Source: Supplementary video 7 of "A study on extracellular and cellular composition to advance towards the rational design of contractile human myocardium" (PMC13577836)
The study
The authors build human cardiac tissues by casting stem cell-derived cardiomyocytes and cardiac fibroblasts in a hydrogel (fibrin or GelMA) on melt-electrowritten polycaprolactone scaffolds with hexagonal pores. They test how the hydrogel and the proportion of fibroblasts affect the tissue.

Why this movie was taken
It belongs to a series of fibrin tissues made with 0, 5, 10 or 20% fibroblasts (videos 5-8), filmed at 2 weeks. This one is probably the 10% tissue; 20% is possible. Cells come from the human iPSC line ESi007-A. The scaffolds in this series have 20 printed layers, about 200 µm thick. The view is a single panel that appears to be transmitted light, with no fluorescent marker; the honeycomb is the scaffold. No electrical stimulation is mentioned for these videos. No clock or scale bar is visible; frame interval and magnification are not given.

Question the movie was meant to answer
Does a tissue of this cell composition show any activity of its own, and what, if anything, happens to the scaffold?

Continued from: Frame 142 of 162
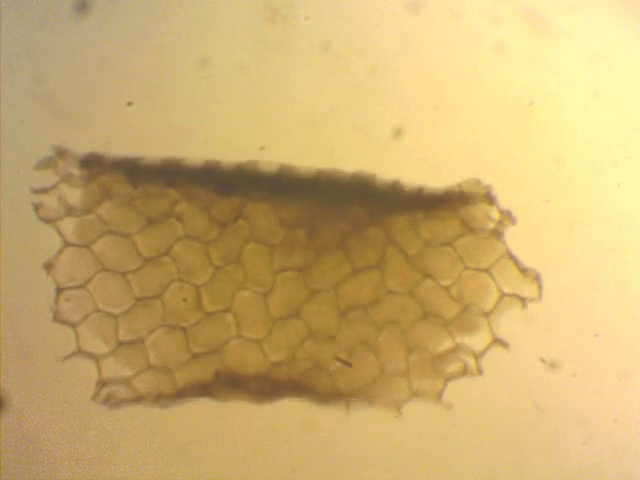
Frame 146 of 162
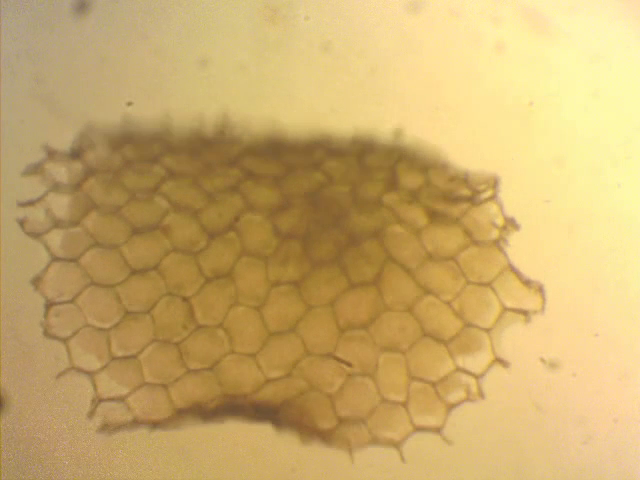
The tissue relaxes across its full width, bringing the fourth beat close to its end. The lower margin swings out first while the dark upper band only loosens. The upper side then opens in one large step, and its hidden rows reappear, still foreshortened beneath a blurred rim. The mid-width grows by about a third and the length by only a few percent, mostly at the left cut end, so unbending again dominates.

Falling calcium is probably freeing cross-bridges throughout the coupled cardiomyocytes while polycaprolactone and stretched matrix recoil. The dense patch moves outward with its neighbours and no area stays folded alone, which argues against a pocket of cells locked in contraction.

Midway, even the central pores soften, because the whole sheet is moving: the centre is carried about a third of a pore toward the lower margin and left end as it unrolls. A change of height could add to the softening. All four recoils have displaced the tissue this way, probably because it unfolds unevenly against fluid or the dish. Identical frame pairs still prevent any estimate of relaxation speed.

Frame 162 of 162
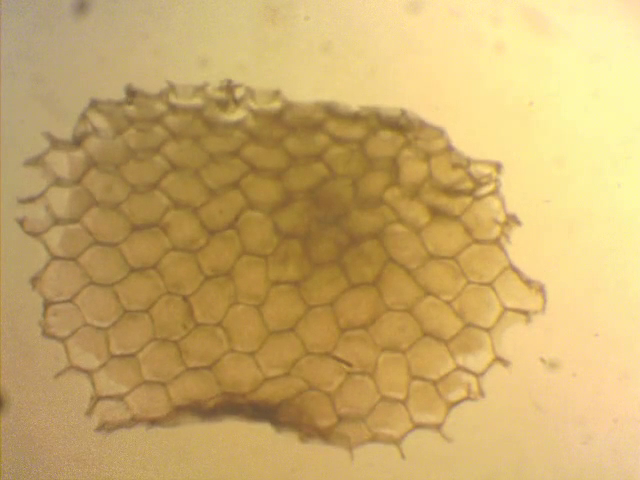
The tissue completes its fourth relaxation and returns to rest. The upper rim swings outward in one large step, then in progressively smaller ones until it stops, and its blur sharpens into separate fibre ends and open marginal pores. The lower margin and cut ends barely move. With calcium probably low and most cross-bridges detached, this slowing return fits bent polycaprolactone and stretched matrix recoiling against fluid drag, with no visible overshoot.

The sheet then stays uniformly still. About 30 frames have passed since the fourth onset, less than any earlier interval, so the absence of a fifth beat does not suggest that activity is failing.

Across four beats, coupled cardiomyocytes contracted spontaneously and repeatedly folded the whole scaffold, which returned each time to nearly the same warped shape but not to the same place: the tissue now lies about one and a half pores from where it began, turned by about 6 degrees. That shows coordinated recruitment and largely elastic bending. It does not measure force or conduction, and this movie alone cannot show what the fibroblast fraction contributes.

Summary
Cardiomyocytes in this engineered heart tissue contract together and bend the polycaprolactone mesh. Presumably, pacemaker-like cells excite the sheet through gap junctions, calcium drives actomyosin shortening, and fibrin plus cell-made matrix passes the pull to the scaffold; none of these molecular steps is visible.

Four contractions begin at about frames 2, 44, 82 and 130. Each folds the sheet like a trough: mid-width drops by about a third, length by only about 4%. The lower margin moves first and releases first, and the upper rim unrolls last, with rest regained by about frames 20, 62, 104 and 154.

The elastic mesh regains its warped shape: its scale at rest is the same in frames 1 and 162 to within about 1%. It does not regain its position. Each relaxation shifts it by roughly a third to a half of a pore, so the tissue ends about one and a half pores away and rotated by about 6 degrees. Timing stays approximate because frames are repeated or missing.

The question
This movie answers the question clearly for activity and scaffold bending. The tissue contracts repeatedly without visible pacing, and its pull folds the whole scaffold: frames 2–6, 44–52, 82–88 and 130–136 show contraction; frames 10–20, 54–62, 90–104 and 140–154 show relaxation. Shape recovery indicates largely elastic bending over four beats, while the dense patch and rolled margin persist as standing deformation.

It answers only partly for composition. The fibroblast fraction is uncertain (probably 10%). The three neighbouring movies examined from this set also contract repeatedly, one with its mesh staying mostly open, so activity is not peculiar to this tissue, and single tissues cannot show what the fraction contributes. In other cardiac microtissues, adding fibroblasts well beyond this range weakened contraction (PMC5437129). Without a clock, scale bar or calibrated stiffness, beat rate, force and conduction remain unknown.

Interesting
1. The tissue moves its resting position with every beat. The shift comes during relaxation and never during the pauses: contraction draws both cut ends in, then recoil pushes out mainly the left one, as in an inchworm. Uneven recoil against fluid or the dish may cause it. The conspicuous marks around the tissue recur in other movies of the set, so they lie in the optics and cannot show that the dish stayed still, but a dish shift timed to four relaxations is unlikely. I am confident of the displacement and moderately of the cause. Test by tracking beads fixed to the dish, with and without a contraction blocker such as blebbistatin.

2. The lower side moves first and the upper side relaxes last in every beat. The lower cells may activate and recover earlier, or the lower edge may be looser and the deeper upper fold slower to unroll. The order is fairly certain, its cause is not. Calcium or voltage imaging with motion blocked would separate these.

3. Beat intervals appear to vary (about 42, 38 and 48 frames), yet the fold is alike. The second beat goes from onset to largely open in about 10 frames, against 14–16 in the others, so frames are probably missing there and the shortest interval may be underestimated. Pacemaker timing may still vary while recruitment stays complete, or geometry may cap bending. Confidence in the irregularity is low; fibrin heart tissues elsewhere beat regularly on their own (PMC3197640). Longer timestamped recordings with force measurement and controlled pacing would test it.

